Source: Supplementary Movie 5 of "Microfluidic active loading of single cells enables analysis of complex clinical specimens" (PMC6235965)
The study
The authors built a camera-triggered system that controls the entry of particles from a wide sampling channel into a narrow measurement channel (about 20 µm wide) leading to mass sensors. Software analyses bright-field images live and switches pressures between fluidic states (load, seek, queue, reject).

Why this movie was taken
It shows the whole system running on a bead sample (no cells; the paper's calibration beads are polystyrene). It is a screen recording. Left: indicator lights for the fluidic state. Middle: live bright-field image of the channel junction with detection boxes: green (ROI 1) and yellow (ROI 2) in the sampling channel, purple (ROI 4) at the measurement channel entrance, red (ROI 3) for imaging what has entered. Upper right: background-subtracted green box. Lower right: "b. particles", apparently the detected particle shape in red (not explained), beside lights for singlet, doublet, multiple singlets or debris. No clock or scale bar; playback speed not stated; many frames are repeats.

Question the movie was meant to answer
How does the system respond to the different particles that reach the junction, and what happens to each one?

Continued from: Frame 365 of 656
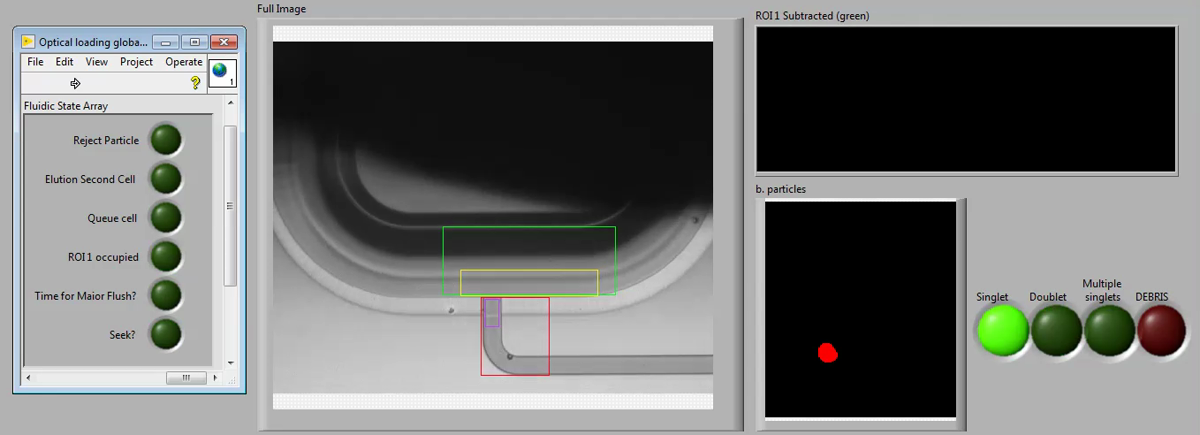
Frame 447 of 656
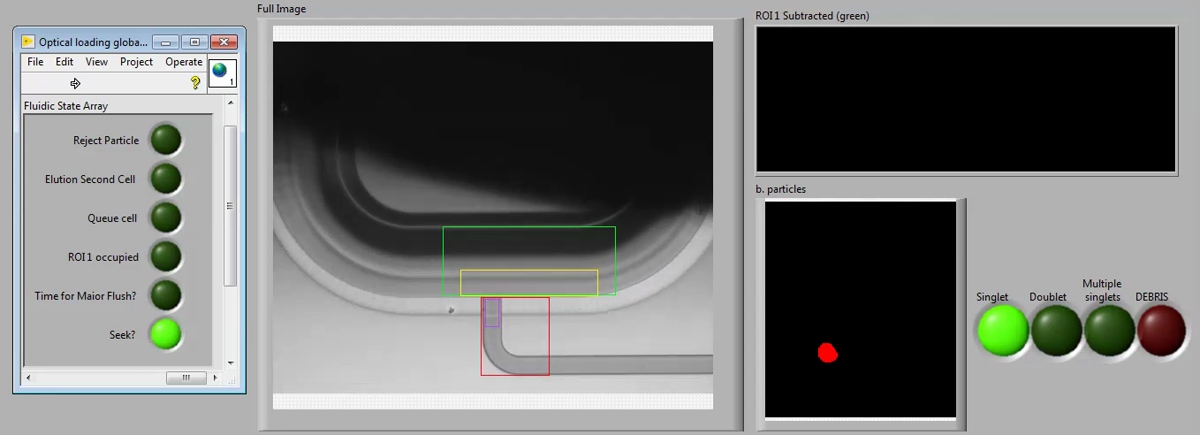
The gate delivers the accepted bead and, while it is on its way, twice finds and turns back the next one. Flow carries the first bead steadily along the narrow channel and out of view toward the sensor, with no reversal, so its acceptance holds; the weighing itself lies outside this view. Seek comes on while that bead is still in transit, so the gate does not wait for the narrow channel to empty.

The search brings the single bead waiting in the right arm down into ROI 2. Queue and ROI 1 occupied light, and it is carried straight back up the right arm. A second Seek moves the bead pair, probably the rejected doublet, into view in the left arm and back up it, then draws a single bead into ROI 2 again. Queue lights and this bead too is sent back. Seek is on again now.

The timing gives the reason. The doublet was turned back in the same way early on, also while a Singlet verdict was stored, but the bead found after the rejection was loaded without delay. Queuing after an accepted particle therefore probably keeps two beads from reaching the sensor together, as the authors' companion diagrams describe. Singlet is the accepted bead's stored verdict.

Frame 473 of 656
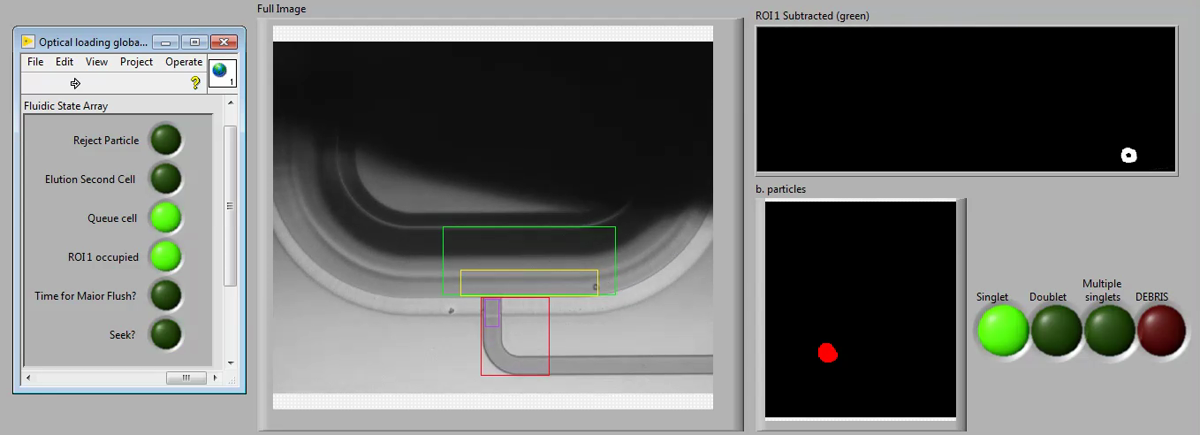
The gate's search now moves two separate particles and catches the single bead. With Seek on, two touching beads come into view in the left arm, then withdraw toward its upper end. Next, a lone bead comes down the right arm and enters the detection zone. Both later movements fit one leftward flow through the U, so Seek includes flow reversals, sweeping fluid first rightward and then leftward.

The pair is probably the rejected doublet, still in the sampling channel and free to be found again. Seeing it on the opposite side from the single bead supports the view that the particle waiting in the right arm earlier was a single.

Seek is still lit when the bead is already inside ROI 2, another sign of lag. Queue and ROI 1 occupied then light as the bead shifts slightly back right, to the edge of ROI 2. It lies low, near the side-opening wall, which would favour capture, but the rightward shift fits the reversal that came with Queue on the last two visits. The bead is therefore more likely being held back than loaded. Singlet remains the previous bead's verdict.

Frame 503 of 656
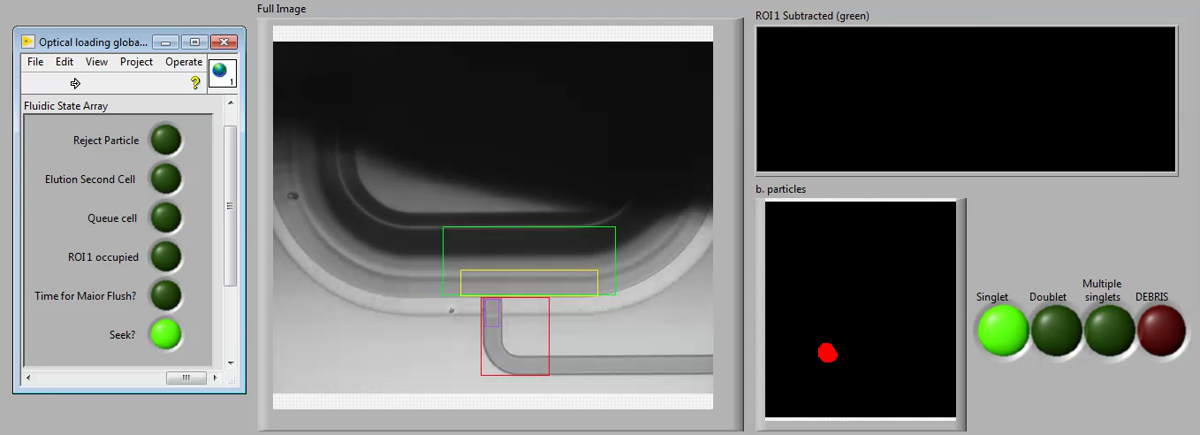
The single bead is turned back again, and the doublet moves in step with the flow on the other side of the junction. Queue and ROI 1 occupied are still lit when the bead has vanished from ROI 1. No bead is seen in the narrow channel and Singlet's shape is unchanged, so it was probably carried into the right arm, though its exit was not captured. Over the same interval two touching beads come into view in the left arm and advance toward the junction, as expected if one rightward flow drives both. The low path near the wall did not matter, because Queue reversed the flow before the bead reached the opening. This is the third such delay since a bead was accepted.

With all lights off, the pair creeps slightly back, then nearly stalls, so the idle flow is again weak and leftward. Once Seek is lit, the pair first shifts toward the junction, then sweeps well up the arm. This reversal while Seek stays lit strengthens the idea that searching drives fluid both ways. The pair changes tilt as it travels, probably turned by shear, but its beads stay joined.

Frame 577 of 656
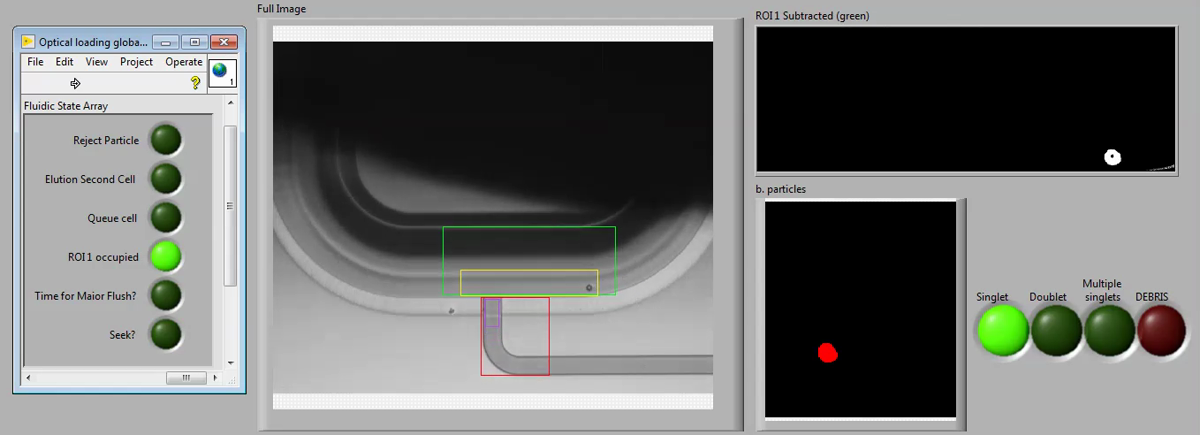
Seek brings the single bead back twice, and only on the second return does the flow after the search carry it toward the measurement entrance. As the doublet leaves up the left arm, a lone round bead comes in low from the right and reaches ROI 2, probably the one queued earlier. ROI 1 occupied lights, and the bead reverses to just outside ROI 1. With the lights off it drifts slowly left and touches ROI 1, is pushed back into the right arm, and drifts left again. This resembles the earlier queuing, although Queue is not seen lit.

Seek then nudges both particles rightward before sweeping the bead left into ROI 2. It is set back once more, but only to the edge of ROI 1. From there, with Seek off and ROI 1 occupied lit, it moves slowly and steadily left and now sits just inside ROI 2.

The bead lies low in the channel on both visits, so flow direction, not closeness to the wall, separates them. The likely reason for the change is that the delay after the accepted bead has run out. The slow leftward approach resembles that of the earlier bead that loaded. This one is not yet inside, and Singlet is still the previous verdict.

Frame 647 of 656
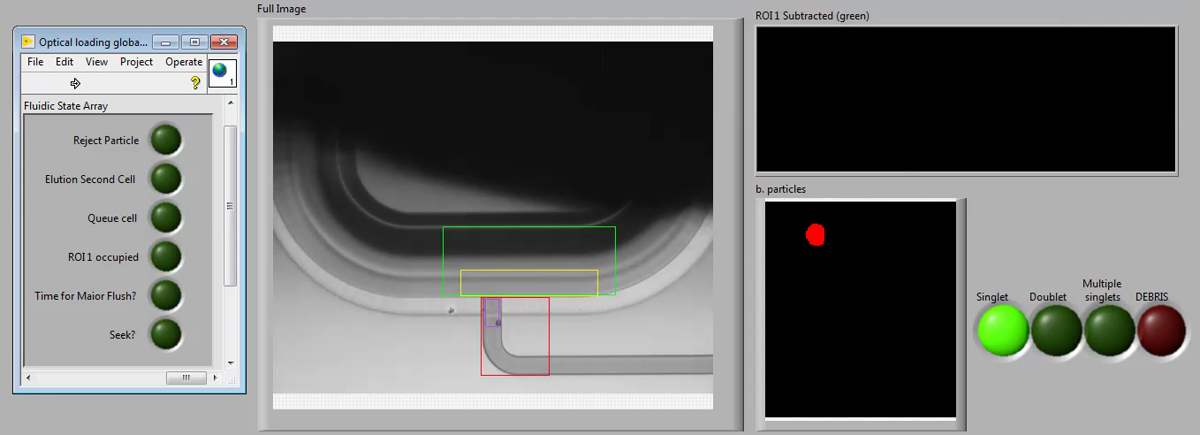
The gate loads the single bead and at once judges it a singlet, so the particle it had been holding back is captured and, so far, accepted. Flow carries the bead leftward along the side-opening wall at a slow, fairly even pace, easing slightly near the measurement entrance. No reversal interrupts it, which fits a queuing delay that has ended. The converging flow then pulls it in, and it now sits at the lower edge of ROI 4. It hugs the wall on the side it came from, as expected in laminar flow, where streamlines keep their order through the turn.

Singlet was already lit, but a new round shape has replaced the stored one, so this is a fresh verdict. That shape lies near the top of its panel, slightly above the bead's present place in ROI 3, so the image was probably taken just after entry. Judging therefore does not require reaching the bend, where I placed the first bead's image.

Reject Particle, Queue and Seek are dark. Loading again followed a slow approach under ROI 1 occupied, now off. Delivery to the sensor is not yet shown.

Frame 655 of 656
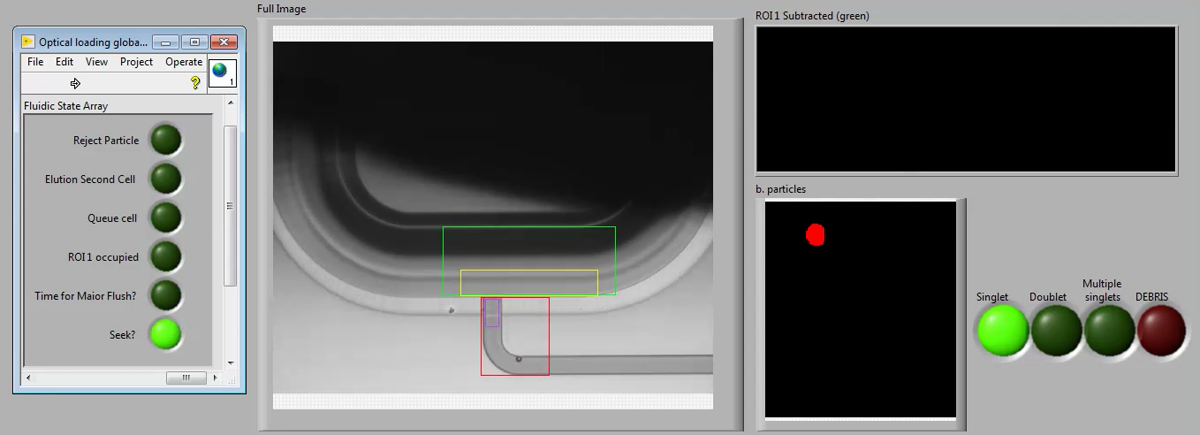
The gate lets the second bead pass and starts looking for the next particle. Flow carries the bead down the narrow channel and round the bend with no pause or reversal, while Reject Particle stays dark and the fresh Singlet result holds. The bead keeps to the same side throughout, now the inside of the bend, as expected when laminar streamlines keep their order.

Seek lights while this bead is still in ROI 3, just past the bend, again showing that the search overlaps with transit. The bead's continued advance suggests that pressures along the sampling channel can be changed while inflow to the narrow channel is maintained, though the search flow may only just be starting.

Across the movie, one doublet was loaded and rejected, and two single beads were accepted. The first was carried out of view toward the sensor; the second is still on its way. No Multiple singlets or Debris verdict was seen, so those responses remain untested here.

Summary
Laminar flow carries polystyrene beads through a wide sampling channel. Software shifts pressures to find a bead, draw it into the narrow side channel, judge its shape there, and let it pass or push it back. The movie has no clock, so times are frame numbers.

From about frame 17 to 149, searching repeatedly brings touching beads, almost certainly one doublet, to the junction, and after each detection the flow carries them back up the right arm (25, 61, 93, 127, 137). From 169 they are no longer sent back into that arm: they overshoot to the left, are swept back, and load at 263. At 265 the pair is judged a doublet and Reject lights. It runs on past the bend to 269, then reverses and is back in the left arm by 279. A lone bead is found at once (295 to 303), drifts slowly to the entrance, is at the bend by 363, is judged a singlet at 365 and leaves toward the sensor by about 399. The next single bead is found and turned back several times (391, 427, 473, 515), then loads and is judged a singlet at 647. By 655 it has rounded the bend while Seek is already on. Singlet at frame 1 was a stored verdict.

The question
The movie answers most of this. After entry, shape decides: the doublet triggers Reject Particle and is visibly expelled (265 to 279), whereas two single beads get a Singlet verdict and continue.

Before entry, recent history seems to decide. While a Singlet verdict is recent, a particle of either kind is turned back, several times with Queue lit (19, 91, 391, 427, 473); after the rejection the next bead loads with no Queue. This matches the authors' companion diagrams, where Queue reverses flow toward the sample to keep loading events a minimum time apart, and their description of this movie, in which the second singlet is delayed. A related platform also loads cells at fixed intervals [PMC6260722]. The repeated departures are thus mostly deliberate delays, not failed captures.

Several things remain uncertain. Some reversals occur without Queue seen lit (61, 137, 517), so the command there is inferred. What preceded frame 1 is unknown. Groups and debris were never judged, weighing lies outside the view, and so few particles cannot give an error rate.

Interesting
These are beads, so the cell implications are my extrapolation.

First, the verdict seems to rest on outline: at 265 two touching beads become one elongated body. Dividing cells or budding yeast might therefore be rejected as doublets, biasing mass data against late cell-cycle stages. This is plausible but untested here. Load cells with a cell-cycle reporter and compare rejected with accepted cells.

Second, waiting particles are recycled. Queued beads are swept through the junction several times, and the rejected doublet stays in the sampling channel and is moved again (about 409 to 549). Cells could be repeatedly sheared, or rejected ones resampled, before measurement. I am fairly sure of the recycling, less of identity. Test with uniquely labelled beads, then compare viability and stress reporters against the number of passes.

Third, the beads stay joined through repeated reversals, entry into the narrow channel and tumbling on the way out (149 to 281), so they probably adhere. I am fairly sure of joining, less of its cause. For cells, such flow may not separate sister or sticky pairs. Vary surfactant, or dissociation treatment for cells, and flow rate, and score separation.

